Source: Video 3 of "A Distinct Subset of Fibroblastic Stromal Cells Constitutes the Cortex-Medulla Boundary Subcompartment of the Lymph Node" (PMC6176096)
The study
The authors use fluorescent reporter mice to map the fibroblastic stromal cells that form the framework of the different zones of the mouse lymph node, and examine how immune cells are arranged and behave in those zones.

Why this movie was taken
It is part of the live imaging of B cells in the deep cortex periphery, a zone of the deep cortex next to the medulla. B cells from normal mice were labelled with the dye CMTMR (red) and injected into a Cxcl12-EGFP mouse, in which stromal cells expressing the chemokine gene Cxcl12 are green. About 24 h later a lymph node was removed, kept in warm oxygenated medium (about 36 °C) and filmed by two-photon microscopy. Each frame is a projection of a 16 µm deep volume; yellow is where red and green overlap in the view. Left and right panels show the same field; the right adds B cell tracks (white). One frame every 20 s for 20 min; clock printed lower right. Scale bar 20 µm.

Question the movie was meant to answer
How do B cells behave over time in this zone, and how is their behaviour related to the surrounding stromal cells, if at all?

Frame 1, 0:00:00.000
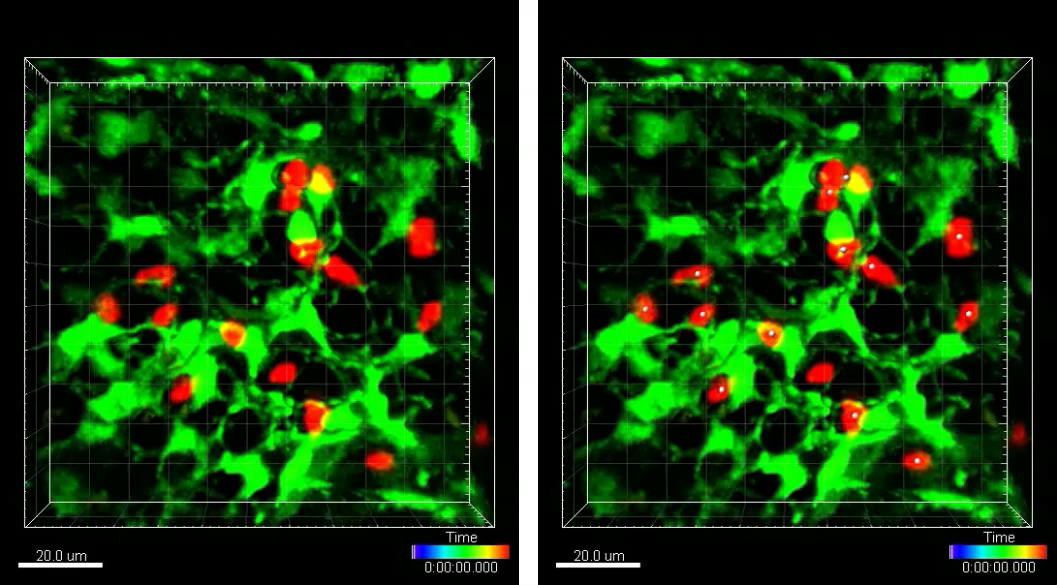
The deep cortex periphery is built on a sponge of fibroblastic reticular cells, and here those that express Cxcl12 report it through EGFP: broad cell bodies joined by thin processes that enclose dark, rounded spaces. These spaces are probably not empty but packed with unlabelled host lymphocytes, with some perhaps occupied by vessels or sinuses. The CMTMR-labelled B cells are therefore a sparse sample of a crowded population. Having had about 24 h to leave the blood and redistribute, they are probably part of the recirculating traffic through the node.

In other lymph node zones, lymphocytes crawl in an amoeboid way along reticular cells, which supply both adhesive footing and chemokines. CXCL12 acts on B cells through CXCR4, so this stroma could guide or hold them, though EGFP marks gene expression and does not show where the secreted chemokine lies.

At the start, about fifteen B cells are scattered through the mesh, many against stromal bodies or processes and several clustered around one stromal strand. Some are rounded and others elongated, which suggests crawling but cannot prove it in a still. Overlap of the labels suggests close apposition, but the projection can also superimpose cells at different depths. Tracking will test whether B cells follow, linger on or ignore this scaffold.

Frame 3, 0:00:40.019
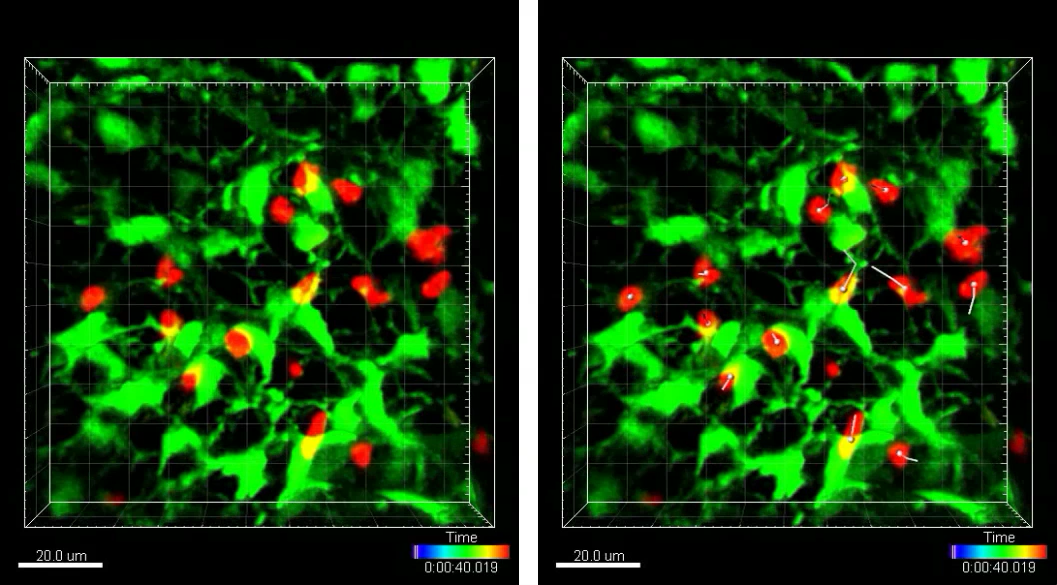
The B cells are alive and crawling, each at its own pace, while most of the reticular scaffold holds its position. The two fastest cells cover roughly 10 µm in 40 s, whereas the cell nestled against a curved stromal body shifts only 2–3 µm. In popliteal node parenchyma, B cells average about 5 µm/min (PMC9715433), so these are probably short bursts within stop-and-go migration.

The central B cell gives the best hint of guidance. It becomes thin and faint beside a fine stromal process, then reappears as a fuller, elongated cell at the next stromal body. It probably squeezed along or past the process, though a brief excursion in depth could look similar. Lower down, another B cell stretches along a thick strand as it advances. Such stretching and rounding suggests actin-driven amoeboid crawling.

The upper cluster is loosening, so its contacts were probably crowding rather than stable adhesion. One fast cell, however, enters a space without bright EGFP, so following visible stroma is not obligatory.

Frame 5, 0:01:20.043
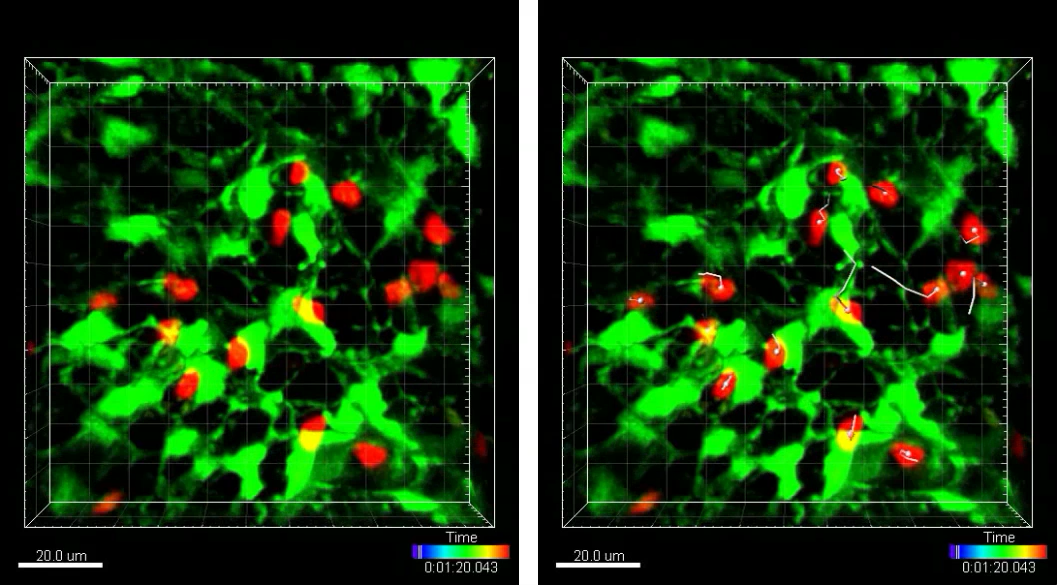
Several B cells slow, turn or double back, supporting stop-and-go crawling over steady directed travel. The central cell, after its burst, settles against the stromal body and shifts only about 5 µm in 40 s. The cell on the lower strand draws in its elongated shape and nearly stalls, still overlapping the strand. Pauses beside stroma could reflect integrin adhesion or local chemokine sensing, but crowding could equally stop a cell.

Pausing is not confined to visible stroma. The fast cell slows and bends its path in a space with little bright EGFP, close to other B cells. The large red body nearby resolves into two B cells, one of which moves toward this group; they may have been touching or merely superimposed in depth.

Near the upper stroma, one B cell elongates and creeps alongside a stromal body, while the cell at the curved body stays beside it. The small central red profile fades out, probably a B cell leaving the imaged depth.

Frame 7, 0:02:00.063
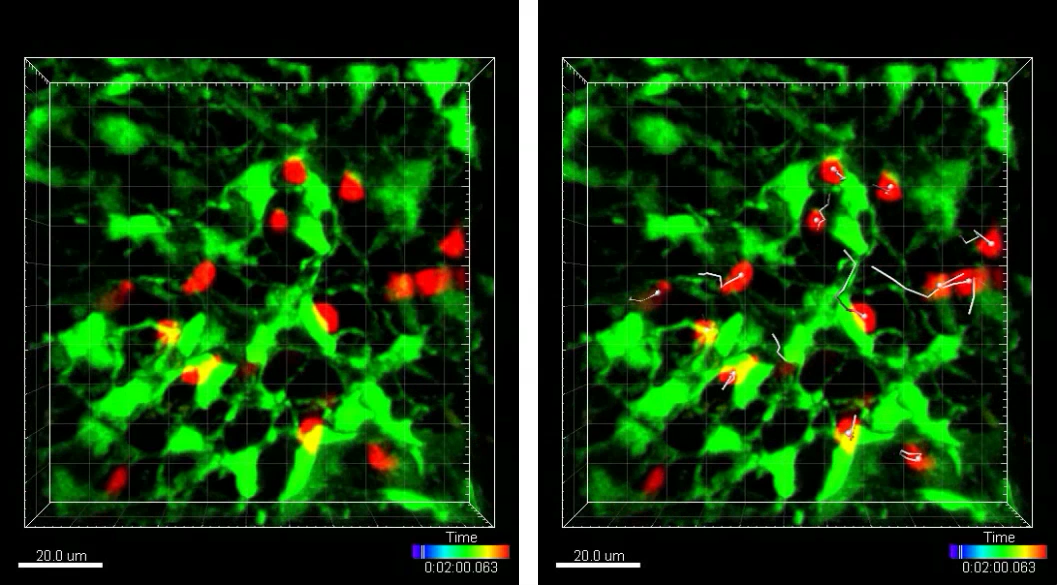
The B cells most closely tied to stroma are now sliding over or around reticular cells, rather than just resting on them. The central cell edges about 4 µm along the flank of its stromal body, with label overlap narrowing to a rim where they meet. One lower-left B cell first rounds up, then stretches across the neighbouring stromal body, probably extending an actin-rich front over it. The B cell at the curved body slips past its lower end, shrinks and fades, so it was not firmly anchored. It probably moved in depth, although nearby stromal outlines change too, so a slight tissue shift may contribute.

Stromal contact does not set one behaviour: the lower-strand cell stays in place, changing shape. Away from bright EGFP, the middle-left cell elongates and advances about 5 µm. In the right-hand group, bodies merge and separate within 40 s, favouring brief contacts or passage at different depths over stable adhesion; individual identities are uncertain there.

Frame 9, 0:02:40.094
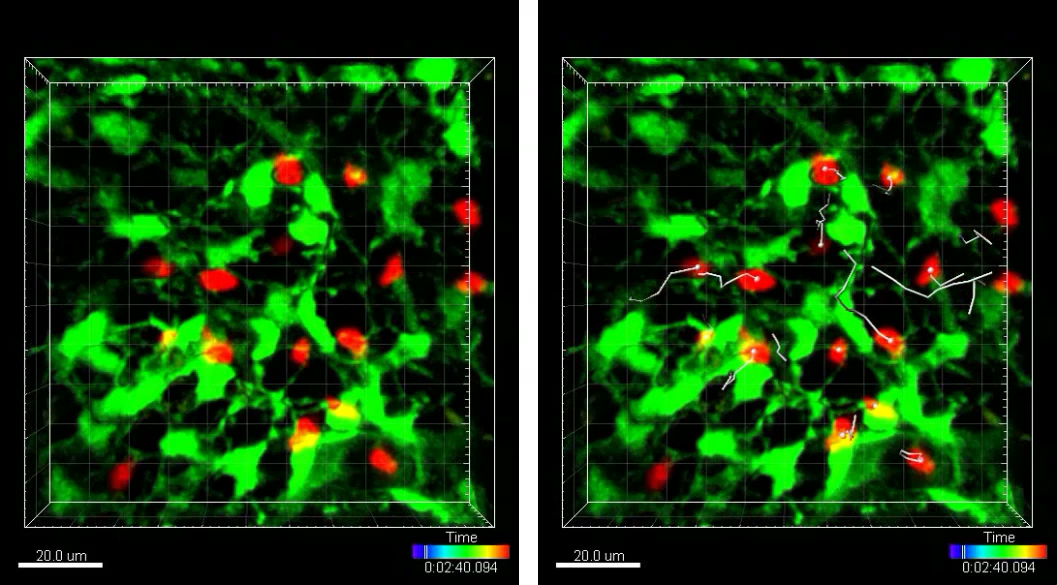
The B cells nearest stroma are using reticular cells as transit surfaces. The central B cell follows its stromal body to the lower tip, stretching there, then crosses onto the fine processes leading to the next stromal body and shortens again, about 8 µm in all. That is the clearest case yet of stroma-to-stroma travel, probably actin-driven crawling with contact or local chemokine setting direction. The lower-left B cell likewise slides off the far end of the reticular cell it had covered.

The mesh also carries traffic in depth: one B cell brightens in a space crossed by fine processes, another spreads over the lower-right stromal body, while an upper B cell creeps past a stromal body and fades.

Speed does not require bright EGFP, since the far-left cell covers about 11 µm where stroma looks sparse. The right-hand group disperses, supporting brief encounters or passage at different depths, whereas the lower-strand cell still lingers.

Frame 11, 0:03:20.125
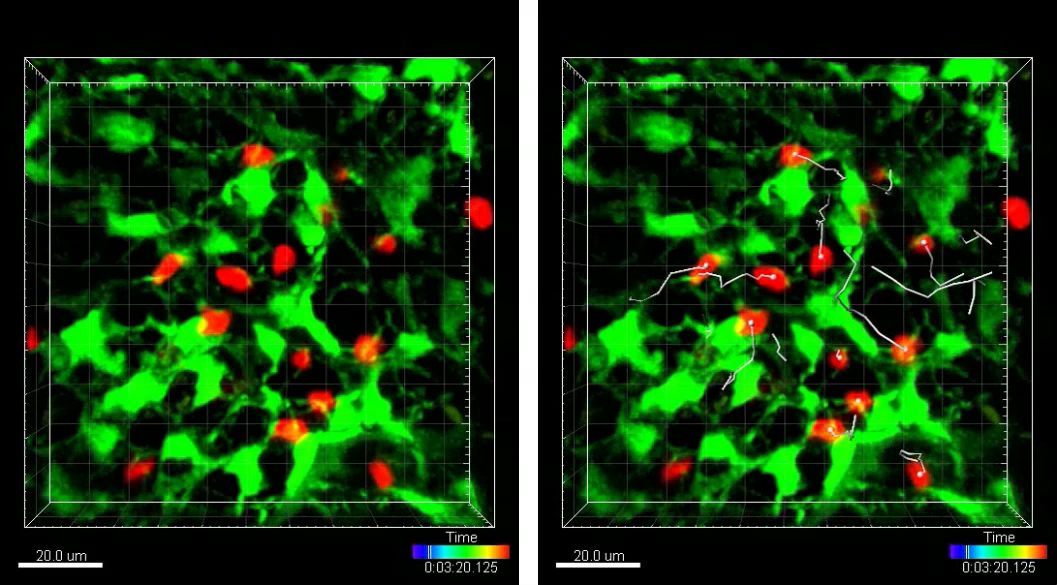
The B cells keep exchanging one stromal contact for another, crawling across reticular cells and on to the next. The upper B cell shows it best: it leaves a cell-sized gap between two stromal bodies, stretches over the top of one, then rounds up on its far side, about 8 µm away. This looks like amoeboid crawling, probably with the stromal surface giving traction. The gap stays open to view, so an unlabelled lymphocyte may have filled it.

The lower-right B cell thins as it peels off its stromal body, then rounds up in the mesh beside it. The lower-strand cell, after its long stay, shifts about 4 µm across the strand, so that contact was a pause rather than firm anchorage. The lower-left cell climbs about 7 µm along adjoining stroma.

Away from bright EGFP, the far-left cell slows after its sprint, while the faint B cell in the central space brightens, probably rising into the imaged depth. Stromal outlines nearby also change, so a small tissue shift may contribute.

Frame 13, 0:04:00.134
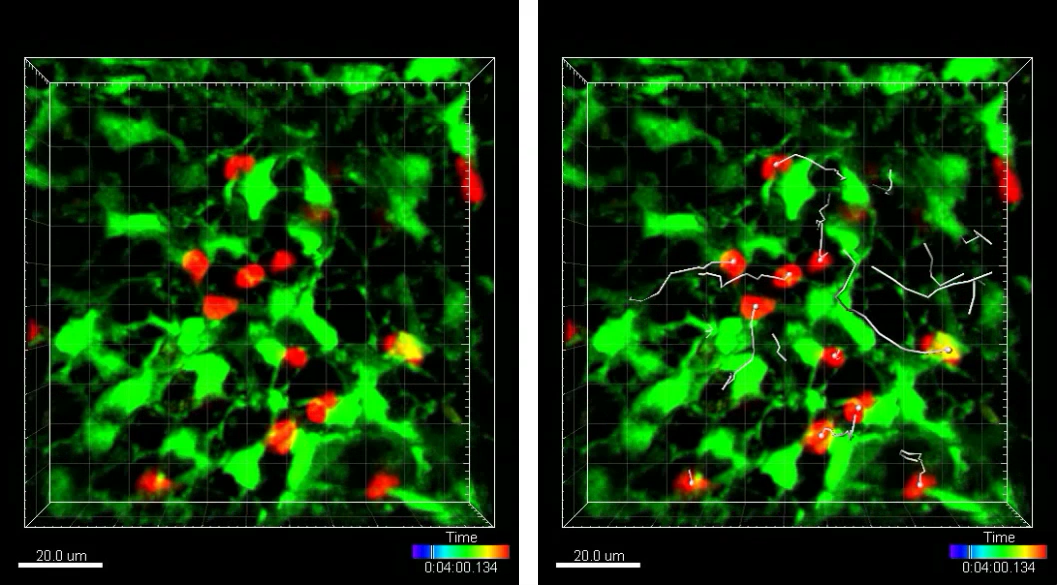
The B cells go on stepping between reticular cells. The best-followed cell, which travelled down the central stroma, leaves the tip of a branched stromal body and advances steadily, about 4 µm and then 5 µm in successive 20 s steps, onto the next stromal body. There it spreads out as its label overlap rises to about 70%, so it is probably crawling over that surface, although passing above or below it would look similar. The upper B cell rounds the flank of its stromal body, stretching against it and then compacting on the far side.

Stroma is not holding them all: the lower-left B cell loses its overlap and moves about 4 µm into a space without bright EGFP. Two others advance there beside a nearly stationary cell, so the four draw closer, perhaps by sharing a path or by chance.

The two lower-strand cells mainly change shape. Several upper-right B cells fade together, and nearby stromal outlines alter, so a small depth shift may add to real migration out of the volume.

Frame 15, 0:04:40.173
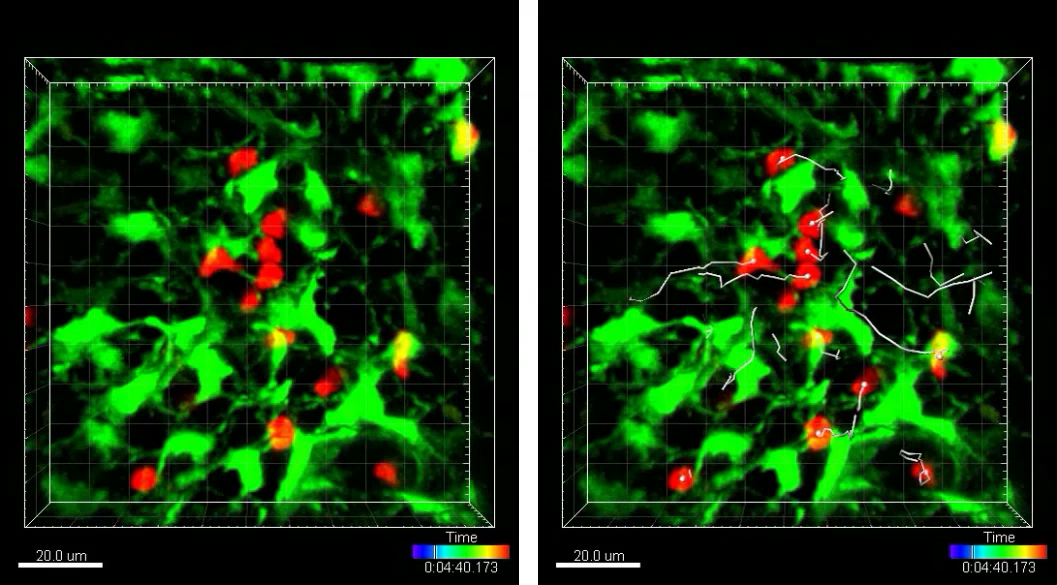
Several B cells funnel into one shared passage, so crawling traffic can converge without lasting stromal contact. The middle-left cell and its neighbour advance about 5 µm, the lower-left cell follows by about 7 µm, and a fifth B cell slides out from beside an upper stromal body, covering about 11 µm. Three bodies end stacked nearly edge to edge, with the others close by. Bright EGFP touches only parts of this group, so they probably share a path or soft chemokine cue, though chance and differences in depth remain possible.

Elsewhere, reticular cells still serve as footing. One central B cell shifts about 4 µm onto the adjacent stromal body, and another near the field's edge travels about 10 µm and spreads over stroma. The best-followed cell stays overlapping its new stromal body but elongates along it, so it is pausing while remaining motile. One lower-strand cell finally departs, about 6 µm into the mesh, while its partner lingers, which again makes such contacts temporary.

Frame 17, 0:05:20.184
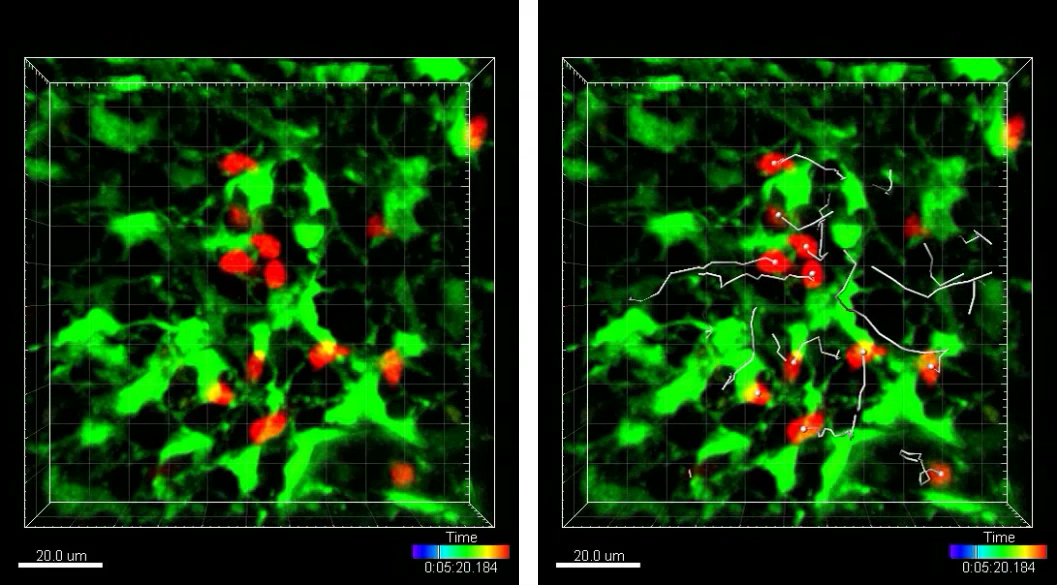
The B cells are again stepping between reticular cells, and two now use the same stretch of scaffold. The cell that left the lower strand continues about 7 µm across the mesh to the lower tip of the central stromal body, where it spreads with label overlap. The best-followed cell passed this tip earlier, so it may be a shared foothold, though two visits could be coincidence. That earlier traveller loses and partly regains overlap while shifting only about 3 µm, so its pause is not rigid anchorage.

The central B cell slides about 8 µm along its stromal body and lengthens at the tip; the stromal outline shifts too, so part of this may be tissue movement. Its lower-strand neighbour elongates but barely advances.

The converging group pauses unevenly: two cells stay nearly in place, one closes in by about 5 µm, and the uppermost turns aside and dims. Elsewhere, a faint B cell brightens against stroma as the lower-left cell fades, probably reflecting continued crawling in depth.

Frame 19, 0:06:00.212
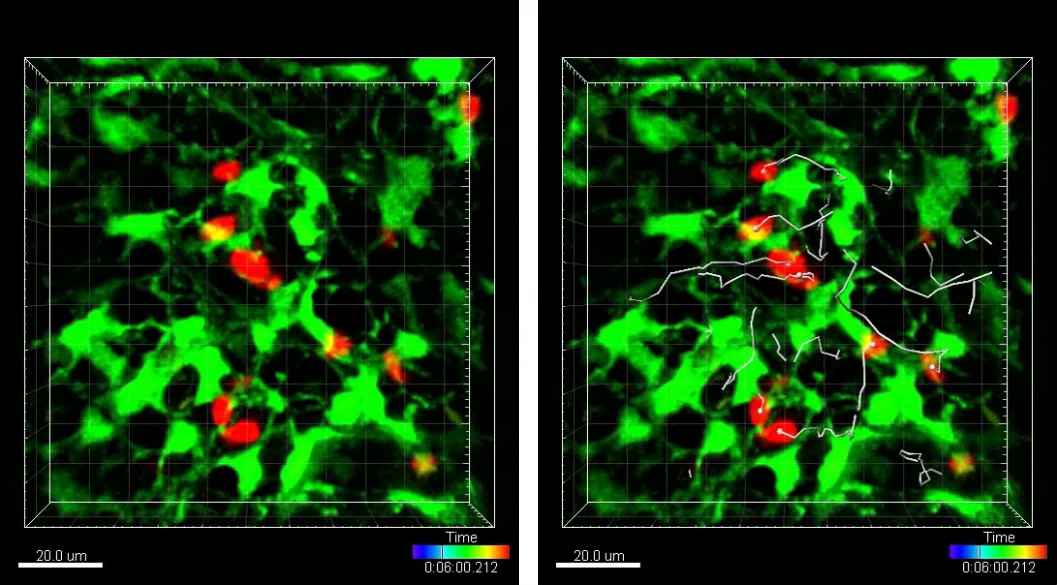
The B cells' pauses are ending, as cells that had lingered on reticular cells crawl away while a previously free one gains contact. The long-lingering lower-strand B cell, which had mostly changed shape, slides about 6 µm off the strand and loses its label overlap. The lower-left cell slips about 4 µm along the edge of its stromal body, so the two now lie almost touching. Separate routes have brought them together, so this need not be attraction.

The B cell that had turned aside from the converging group brightens, then moves about 5 µm to overlap a stromal strand. The remaining three draw into one mass whose boundaries cannot be resolved, probably by crowding or overlap in depth. At the lower tip of the central stroma, the B cell shifts about 3 µm around the tip and gains overlap, while the best-followed cell thins in place.

The central B cell thins and fades, probably leaving the volume. The upper stromal arch also changes outline, so slight tissue movement in depth may explain some overlap changes.

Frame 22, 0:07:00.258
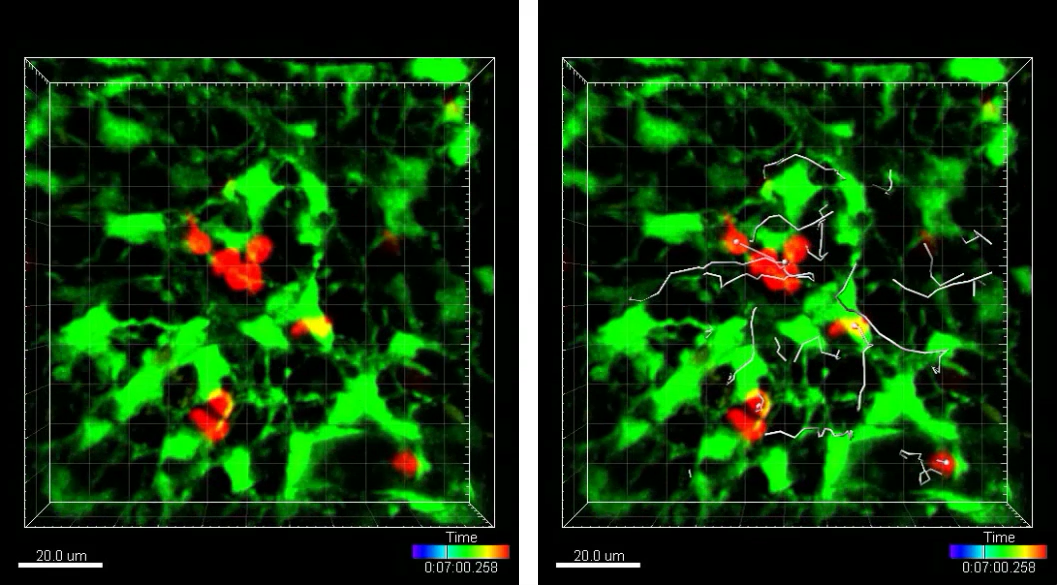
The B cells use the same reticular scaffold in both directions. The cell at the lower tip of the central stroma climbs about 7 µm up the body that the best-followed cell earlier descended, stretching across it with extensive label overlap. Such two-way traffic favours a shared foothold over a fixed one-way chemokine cue, though the two cells may differ in responsiveness. The best-followed cell shrinks and disappears, probably leaving the imaged depth.

In the converging group, a faint B cell brightens into a full body while another, with a thin tail, lies to one side. The bodies briefly form a continuous chain and then partly separate, so they are probably jostling rather than fused or firmly bound, but who is who is uncertain.

The former lower-strand cell moves about 7 µm to press against its neighbour, which gains stromal overlap. The lower-right cell instead slips about 4 µm and loses overlap. The upper B cell dwindles at its stromal flank; nearby stromal outlines change too, so tissue movement in depth may contribute.

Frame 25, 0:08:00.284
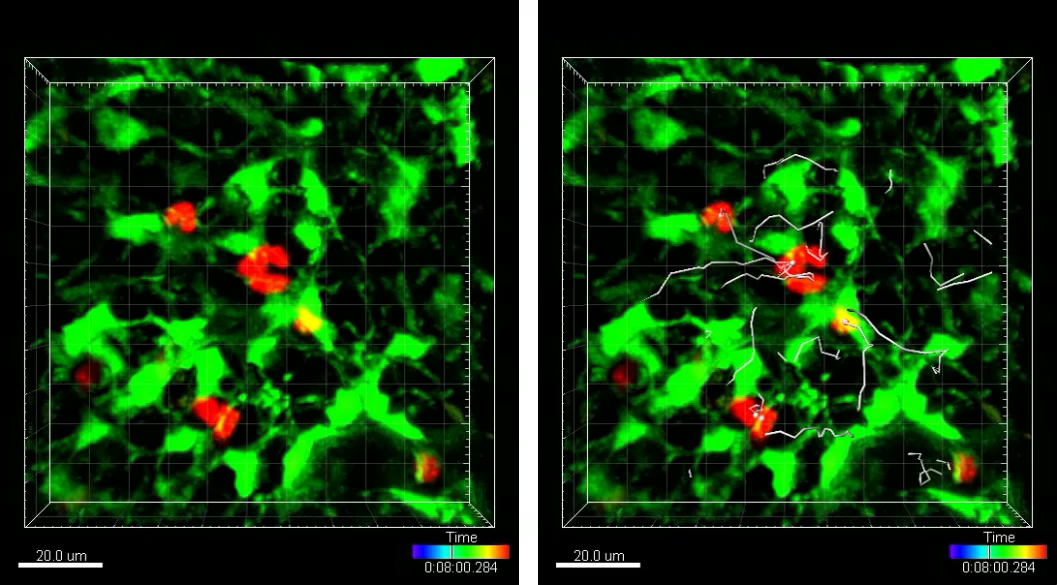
The B cells alternate between reshaping on the move and holding onto a foothold. The tailed cell leaving the converging group pinches into two lobes, then compacts beside the tip of a stromal body, about 6 µm from its start. It may have narrowed to pass a tight spot or simply contracted around a waist, and two cells superimposed in depth could look similar. The cells it left stay together while shifting about 5 µm and rearranging into a curved cluster, so the group is mobile and loses members rather than being stably bound.

On the central stroma, the B cell that had climbed rounds up with nearly complete label overlap and moves only about 2 µm, a pause after its run. The lower-right cell waits about 40 s, then moves roughly 4 µm onto stroma bordering a large dark space. The lower pair merges in outline and reappears side by side, with less stromal overlap.

A B cell brightens within a stroma-framed space at the far left as others fade, again suggesting traffic in depth; stromal outlines shift too, so some tissue movement may contribute.

